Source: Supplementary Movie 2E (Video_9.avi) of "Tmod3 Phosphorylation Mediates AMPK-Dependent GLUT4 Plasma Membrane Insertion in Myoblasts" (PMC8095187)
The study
The authors work with cultured L6 myoblasts and test whether tropomodulin 3 (Tmod3), a protein that caps actin filaments, and its phosphorylation at serine 25 have a role in how cells respond to activation of the energy sensor AMPK, including in actin organisation and glucose transporter delivery to the plasma membrane.

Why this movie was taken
It is the unstimulated control of a set comparing Tmod3 variants with and without the AMPK activator AICAR. Endogenous Tmod3 is knocked down and the S25D mutant, designed to mimic phosphorylation at serine 25, is expressed instead. No AICAR is given; cells were serum starved. Lifeact-tdTomato (grey) labels F-actin. Imaging is by TIRF microscopy, which shows only about 200 nm next to the coverslip. Single panel, labelled "S25D-Control"; 121 frames, one every 15 s for 30 min. Scale bar 10 µm; the white square is a representative 5 x 5 µm measurement region across the cell boundary.

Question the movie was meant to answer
How does F-actin near the coverslip, at the cell edge and in the ventral region away from it, behave over 30 min in this cell without AICAR?

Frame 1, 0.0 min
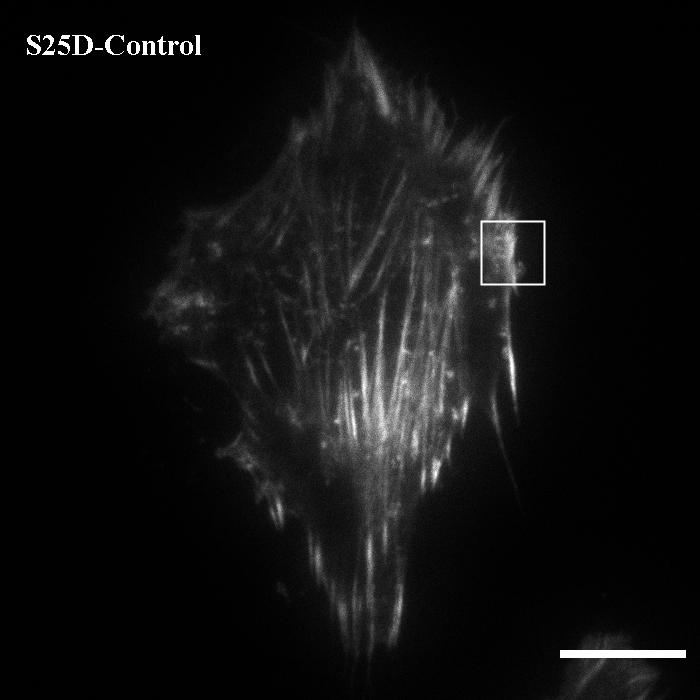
This L6 myoblast is holding itself to the coverslip under tension, with most of its ventral F-actin bundled into stress fibres. Lifeact-tdTomato marks long, nearly parallel bundles along the cell's long axis, densest in the central-lower ventral region. Short, bright, tapered segments at the tapered end and along the margins are probably bundle ends anchored at focal adhesions, though no adhesion marker is present. In other cells, myosin II pulls on such bundles while filaments turn over by barbed-end assembly and pointed-end loss. Tropomodulins cap pointed ends, most tightly on tropomyosin-coated filaments, and so slow that exchange.

Here S25D replaces endogenous Tmod3 to mimic phosphorylation at serine 25, without AICAR, so the movie tests whether the mutation alone is accompanied by actin remodelling. The edge is not uniform: spiky bundles fringe the upper margin, one lateral lobe and the margin inside the measurement square carry a diffuse meshwork that may be protrusive or ruffling, and the concave sides between them look like tensed arcs. Small puncta among the fibres could be endocytic or other actin patches. TIRF sees only actin near the glass, so dark areas may hold actin higher up. One frame cannot show which structures are turning over.

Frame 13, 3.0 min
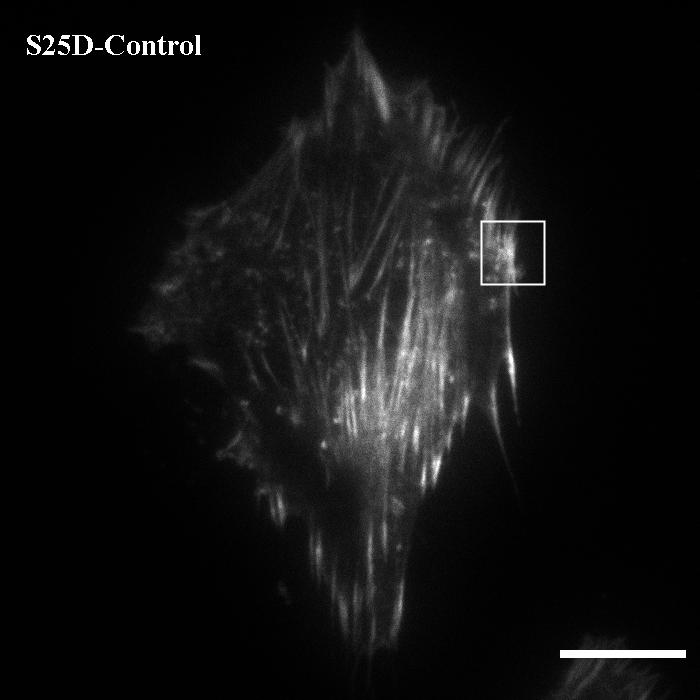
The cell keeps its tensed stress-fibre scaffold while actin turns over faster at its edge and in a diffuse layer over the central-lower bundles. That layer is already thick at 0–0.5 min, thins by 1.5 min and builds up again to 3.0 min, partly obscuring the bundles. It could be cortical meshwork assembling, but membrane settling closer to the glass would look the same. Most long bundles and the bright segments at the tapered end hold their positions, which fits stable anchorage, yet the tapered-end bundles dim by roughly a fifth while the neighbouring cell does not, so they are probably losing filaments.

The lateral lobe changes most: its dense actin patch fades within about a minute, then a fainter, ragged meshwork spreads and the tip ends slightly further out. This supports a protrusive or ruffling edge, probably driven by branched assembly. In the measurement square, actin shifts into streaks and a brighter spot without clear edge advance. Puncta between the fibres change from frame to frame, so they are short-lived or mobile. All this occurs without AICAR, so edge remodelling here does not require it.

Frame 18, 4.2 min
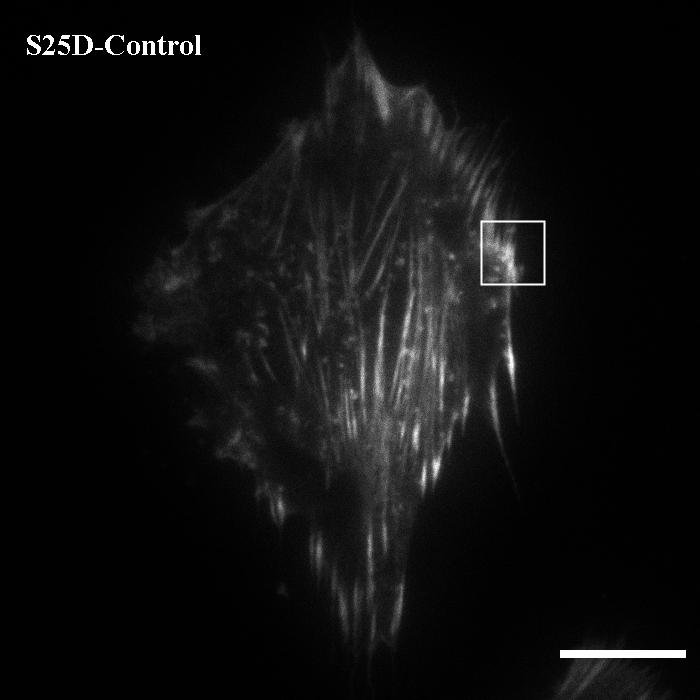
The diffuse actin over the central-lower stress fibres is transient, and the cell clears most of it within about 75 s while the bundles beneath stay in place. The haze fades progressively, leaving individual fibres and their bright ends distinct. Marginal bundle ends stay bright, so a whole-field focus change is unlikely. The cell is probably disassembling a thin cortical meshwork, though local lifting of the ventral membrane could also dim it. Either way, this layer changes faster than the anchored bundles.

The edge keeps remodelling without net spreading. The lateral lobe's ragged meshwork gathers into broader, diffuse patches and its pointed tip becomes blunter, so the earlier slight outward movement has not continued. Beside the apex, the margin smooths into a concave arc by 4.0–4.2 min, which suggests membrane tension between anchored spikes. In the measurement square, actin concentrates nearer the lower part while the boundary holds. Puncta between fibres still rearrange, some as short curved structures.

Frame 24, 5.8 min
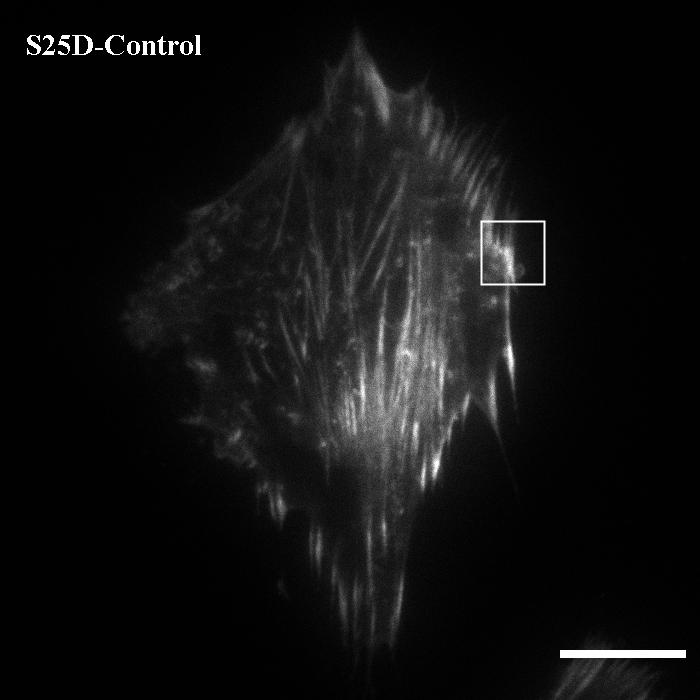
The cell is rebuilding the diffuse actin layer over its central-lower stress fibres, so this layer comes and goes repeatedly. The haze returns from about 5.0 min and strengthens to 5.8 min, roughly 3 min after the previous build-up, while the bundles beneath keep their positions and the marginal bundle ends do not brighten with it. Such local recurrence favours pulses of cortical assembly and disassembly. In other adherent cells, Rho and myosin are recruited to the cortex in repeated pulses (PMC7710677), but repeated approach of the membrane to the glass remains possible, and so few episodes do not establish a rhythm.

The cell also spreads on its lateral side. The lobe extends by about 1 µm as a faint, diffuse sheet, and the concave bay between it and the lower margin fills: its edge moves out by nearly 3 µm, starting near 4 min and bridging small actin spots that already lay ahead of it. Branched assembly probably drives both. Beside the lower marginal bundles, the edge forms a concave arc between neighbouring spikes, consistent with tension between anchors. In the measurement square, actin becomes more compact along a largely stationary boundary.

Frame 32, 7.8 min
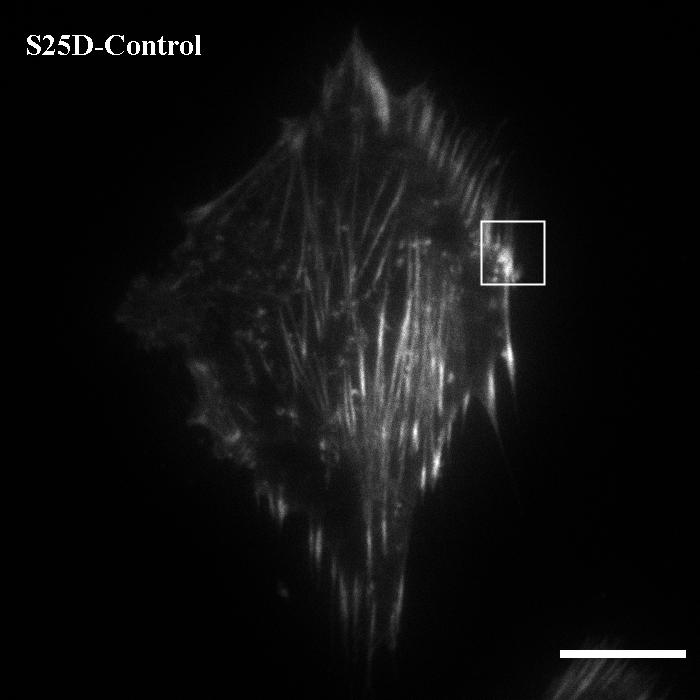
The cell takes down its second layer of diffuse ventral actin, so build-up followed by clearance has now happened twice over the same stress fibres. The haze stays strong through about 6.5 min, then thins from 7.0 min. It clears first over the lower bundles and lingers alongside the upper ones, so disassembly probably spreads across the patch, though a membrane peeling progressively from the glass could look similar. The underlying bundles again emerge largely in place. Two rounds roughly 3–4 min apart strengthen the case for pulsed cortical assembly, but not yet for a regular rhythm.

At the edge, the lateral lobe moves only slightly further out while the ruffle-like patches behind it fade, suggesting branched assembly is weakening there. Above it, a thin bundle sharpens along the margin, consistent with edge actin coming under tension. In the measurement square, the compact streak breaks into bright puncta without net advance. All this turnover continues without AICAR.

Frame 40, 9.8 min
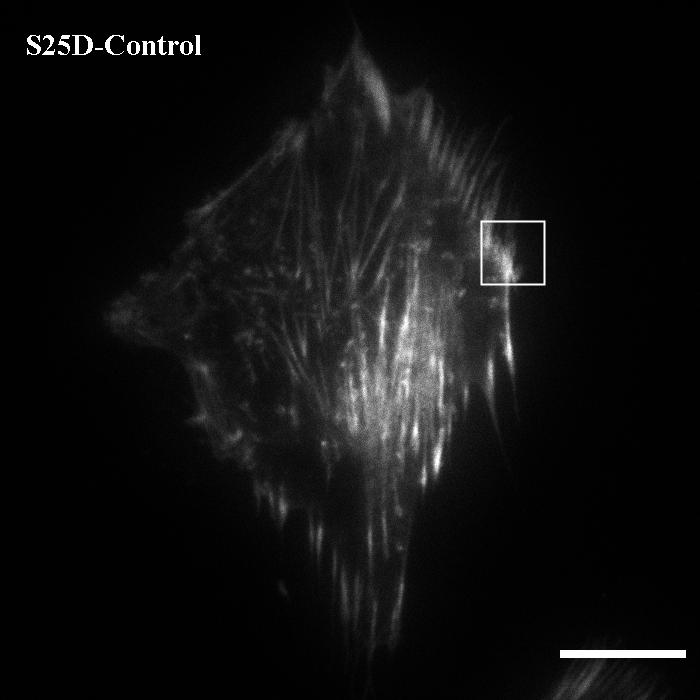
The cell starts a third round of diffuse ventral actin over the same stress fibres, which makes repeated cortical pulses more convincing. The central-lower bundles stay fairly distinct until about 8.5 min. Haze then builds from 8.8–9.0 min and covers the array from its upper bundles to its lower ends by 9.8 min, while the fibres hold position and the marginal bundle ends do not brighten with it. The three build-ups are roughly 3–4 min apart. The upper and lower parts of the layer rise within about 15 s of each other, so the region behaves almost as one unit and no travelling wave can be resolved at this frame rate. A shared trigger, such as a pulse of RhoA or Arp2/3 activity, could do this, but a patch of membrane settling onto the glass could too.

The lateral lobe advances about another 1 µm and narrows from a diffuse sheet into a tapered tip with compact actin at its end and concave flanks. Protrusion is probably now focused at the tip while tension draws in the sides. In the measurement square, the puncta merge into a more continuous band along a boundary that still does not advance.

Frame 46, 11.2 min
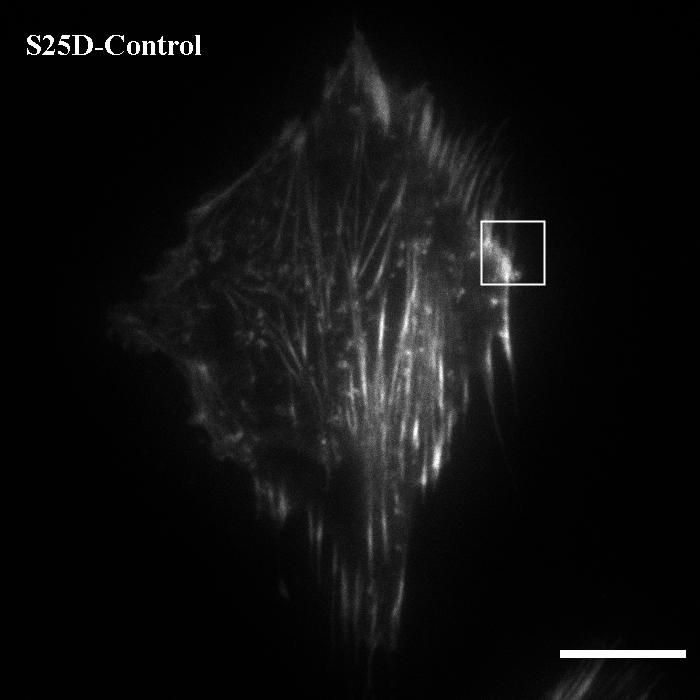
The cell completes a third round of diffuse ventral actin, again dismantling the layer while the stress fibres beneath stay anchored. The haze stays strong through about 10.2 min, then thins, clearing first around the central bundles and lingering over those nearer the measurement square. In the previous round it cleared from the lower bundles first, so the clearance has no fixed direction. Repeated build-up and clearance makes pulsed cortical assembly the likeliest reading, though the ventral membrane could still be moving toward and away from the glass.

Below the measurement square, the cell begins to pull its margin in. The inner of two tapered marginal bundles loses more than half its actin signal, and the web of cell between it and the lower bundles retreats by about 2 µm. This anchor is probably weakening, so cortical tension draws the edge inward. The outer bundle stays bright.

The lateral lobe loses the compact actin at its tip, leaving a faint, ragged edge that draws back slightly. Branched assembly there has probably waned. In the square, actin consolidates into a smoother oblique band without protruding.

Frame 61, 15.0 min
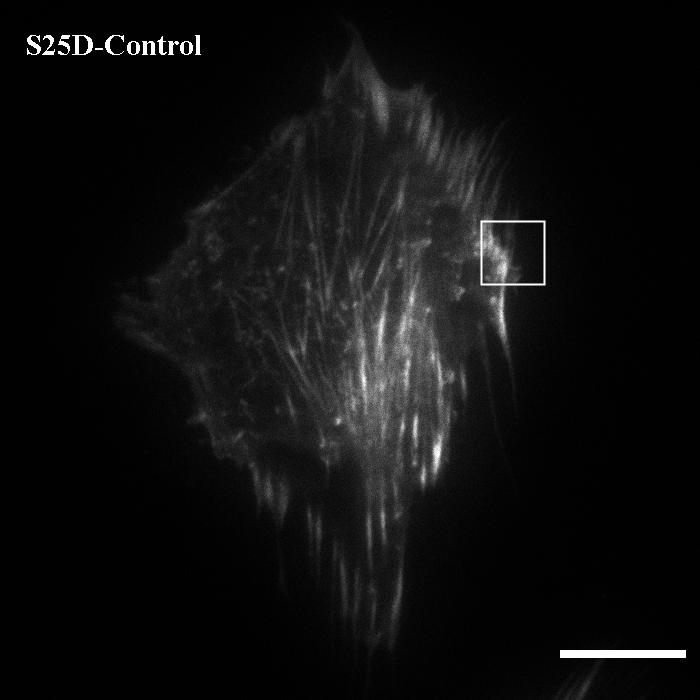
The cell runs a fourth pulse of diffuse ventral actin and starts a fifth, so the build-ups now recur about every 2.5–4 min over the same stress fibres. The haze rises by 12.0 min, peaks near 12.5 min around the lower central bundles, thins but does not fully clear by 13.8 min, then strengthens again by 15.0 min. Repetition in one region while the long fibres persist supports an excitable cortical network, although cyclic membrane approach to the glass still cannot be excluded.

Below the measurement square, the margin keeps retracting, by about another 2 µm. The inner tapered bundle thins to a faint strand left outside the receding edge, like a retraction fibre, while the outer one stays bright but shortens as its brightest part shifts back toward the cell body. The cell is probably releasing one anchor and gathering load on the other. Inside the square, the smooth band breaks into a patchier network that extends slightly inward, without protrusion.

The lateral lobe's tip draws back slightly as its lower flank gathers actin. Toward the tapered end, a thin strand now links the margin to an actin spot lying ahead of it. The neighbouring cell loses most of its signal while upper ventral actin in this cell does not fade, so that loss is probably the neighbour's own and not bleaching.

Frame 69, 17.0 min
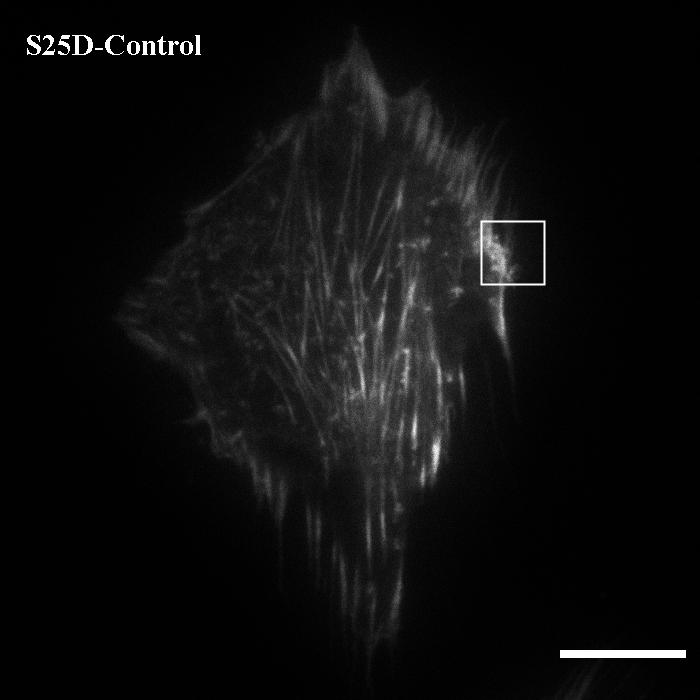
The cell finishes its fifth pulse of diffuse ventral actin and, as the layer clears, shows a sparser stress-fibre array than before. The haze is strongest around 15.2–15.8 min, then thins from 16.0 min. It clears first around the upper bundles and lingers at their lower central ends, where some remains at 17.0 min. The main long bundles keep their positions, but several between them are now faint, so the cell has probably lost part of this array; upper ventral bundles in the same cell do not dim, which argues against bleaching. One remaining bundle looks beaded, either because filaments are being lost along it or because actin patches line it.

Near the measurement square, the outer tapered bundle now dims too and the inner strand almost disappears, leaving a smoother concave margin between the outer bundle and the fibres. This side of the cell is probably losing anchorage. Inside the square, actin stays concentrated as a granular patch without protrusion, while the adjoining spiky fringe becomes more diffuse. The lateral lobe keeps its ragged streaks with little net movement.

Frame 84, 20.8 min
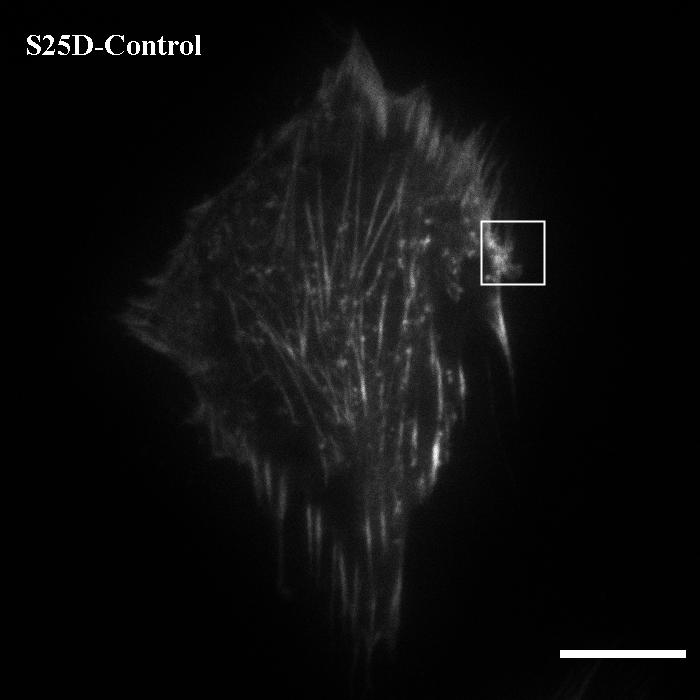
The cell runs a sixth pulse of diffuse ventral actin, this one brief, while more actin puncta appear among its stress fibres. The haze builds by 18.2 min, peaks over the lower central bundles near 19.0 min and largely clears by 20.0 min. That is about 3.5 min after the fifth peak, so the interval stays similar, and most of the remaining long bundles persist. It appears over the upper bundles up to half a minute before the lower ones, a hint of spread along the array.

Puncta also collect between the measurement square and the fibres, where the haze had been weak, so unmasking alone does not explain them; new assembly or arrival of endocytic or other actin patches is likelier. One long bundle near this side becomes thinner and more beaded, probably through local loss or rearrangement of filaments.

In the square, a faint rounded bulge low on the boundary pushes out by about 0.5 µm, a small protrusion, while the denser patch behind it does not advance. The tapered bundle below persists, so the suspected loss of that anchorage has not progressed much. The lateral lobe refills with diffuse actin as the thin marginal bundle above it fades, suggesting renewed meshwork and perhaps lower edge tension.

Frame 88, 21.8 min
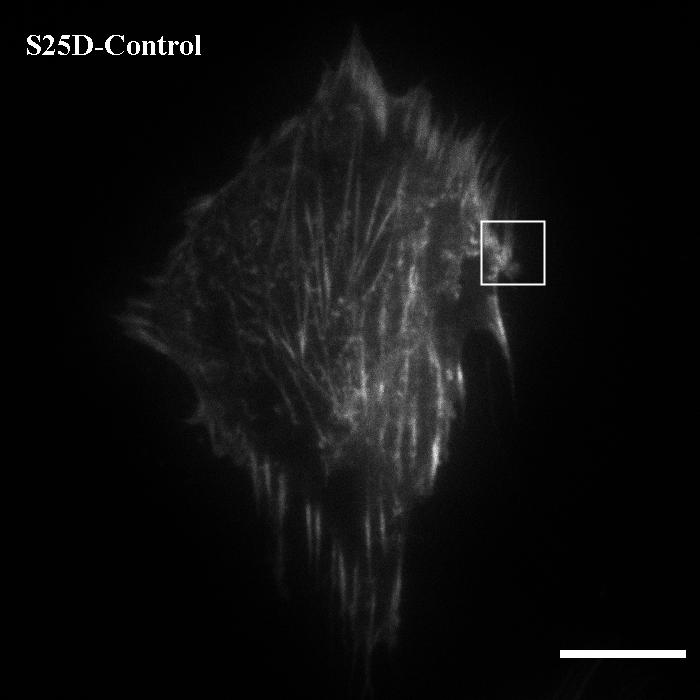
The cell launches a seventh pulse of diffuse ventral actin over the same stress fibres, about 3 min after the sixth began. Little haze is present at 21.0 min, but it appears among the bundles nearest the measurement square by 21.2 min, then strengthens across the lower central fibres through 21.8 min. The long bundles keep their positions, and their marginal ends do not brighten with it, so cortical assembly remains likelier than a focus change.

The puncta that stood out at 20.8 min become indistinct within the same minute. Many lie under the new haze and may be masked, but those near the square also blur into a connected meshwork, so some have probably dispersed or merged.

Below the square, the pulse reaches the thin lamella beside the tapered bundle and makes its concave margin stand out. The edge itself already lay there at 20.8 min, so the cell is adding actin, or bringing membrane closer to the glass, behind an existing arc. Its smooth curve fits a membrane tensed between anchors. Inside the square, the small protrusion holds without further advance.

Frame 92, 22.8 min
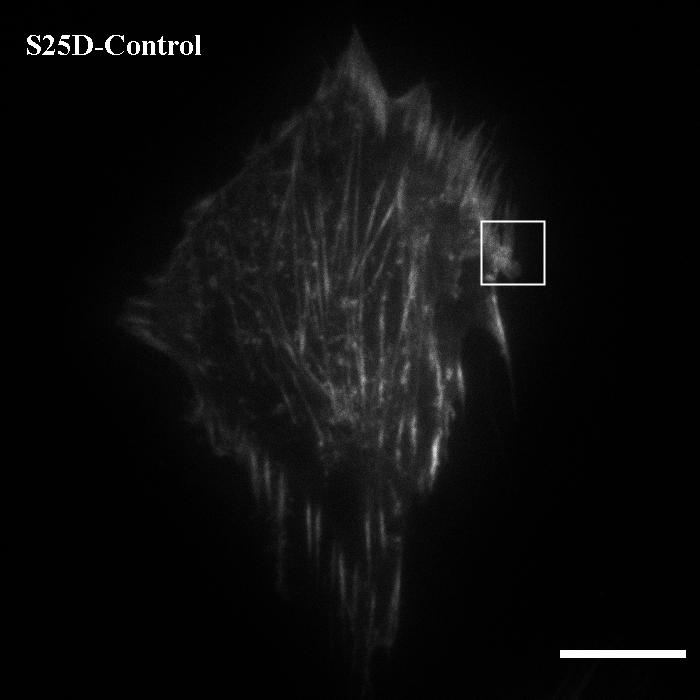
The cell dismantles its seventh pulse of diffuse ventral actin within about a minute, while the stress fibres beneath keep their positions. The haze is strongest around 21.8-22.0 min, about 3 min after the sixth peak, then thins steadily. By 22.8 min it remains mainly as a small meshwork at the lower ends of the central bundles, where the fifth pulse also lingered. The marginal bundle ends dim much less, so the loss is local: filaments are probably disassembling, though membrane lifting could contribute.

Small curved structures and puncta appear between the central bundles at 22.0 min, before the haze has cleared, and rearrange in successive frames. Unmasking alone therefore does not explain them; the layer may break into patches as it disassembles, or endocytic actin may assemble there. Near the measurement square, the connected meshwork fades to a few faint puncta.

Inside the square, the granular patch becomes smoother and its small protrusion rounder, without clear further advance. The concave arc below it persists, consistent with continued edge tension.

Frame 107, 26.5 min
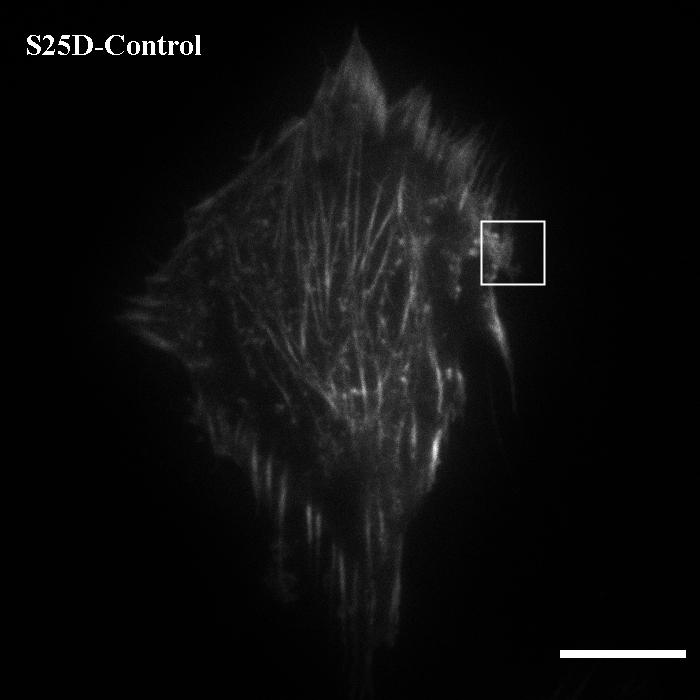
The cell runs an eighth pulse of diffuse ventral actin, peaking almost 4 min after the seventh, at the slow end of the earlier spacing. Little haze remains through 24.5 min. It appears along the bundles nearest the measurement square by 25.2 min, covers the lower central bundle ends by 25.8–26.0 min and thins by 26.5 min. The upper part leads by only about a frame, so spread along the array is suggested, not shown. Bright puncta among the lower bundles precede this haze and form a short row bridging neighbouring fibres by 26.0–26.5 min. They could be actin patches or new crosslinks, so they are not just remnants of a fading layer.

Beside the tapered end, the cell builds a new patch of actin at the far end of the thin strand that runs ahead of its margin. By 24.8 min this has opened into a small, diffuse fan, probably a local protrusion with branched actin, perhaps started at an adhesion left there.

Along the margin above the lateral lobe, a thin bundle sharpens again as the lobe loses diffuse actin and keeps distinct spikes, suggesting renewed edge tension. In the square, actin briefly compacts near 24.5 min, and the low protrusion fades. The tapered bundle below stays clear, so that anchorage has survived.

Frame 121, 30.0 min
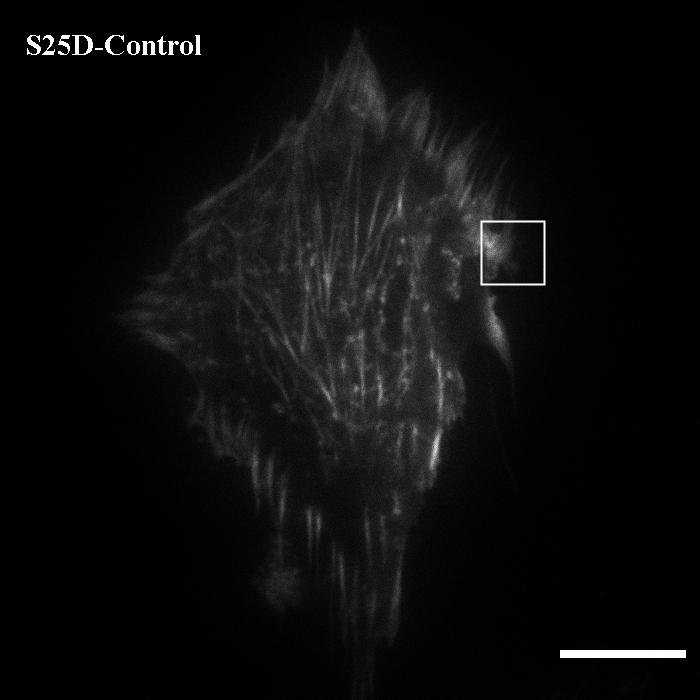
The cell ends the recording with a weaker, ninth build-up of diffuse ventral actin, while most remaining stress fibres hold their positions. The eighth layer is largely gone by 27.0 min. Faint haze returns along the bundles nearest the measurement square around 28.8–29.5 min, roughly 3.5 min after the last peak, and thins by 30.0 min. It barely involves the lower ends, and upper ventral actin has not faded comparably, so weaker assembly is likelier than bleaching.

The row of puncta bridging the lower fibres breaks up, so it was probably transient actin patches, not lasting crosslinks. By 30.0 min, the bundles nearest the square look beaded and puncta form a hooked row beside them, suggesting local filament rearrangement.

In the square, actin condenses against the inner boundary without protrusion, and the tapered bundle below becomes broader and more diffuse, perhaps as its tension eases. Two new sheets grow: the patch at the end of the strand beside the tapered end brightens and widens to about 4 µm, and a smaller rounded one bulges beside the lower marginal bundles. Both probably are local meshwork protrusions, though membrane settling onto the glass would look similar.

Over 30 min without AICAR, this S25D cell remodels its cortex and edge repeatedly but gains no area overall; this movie alone cannot attribute that to S25D.

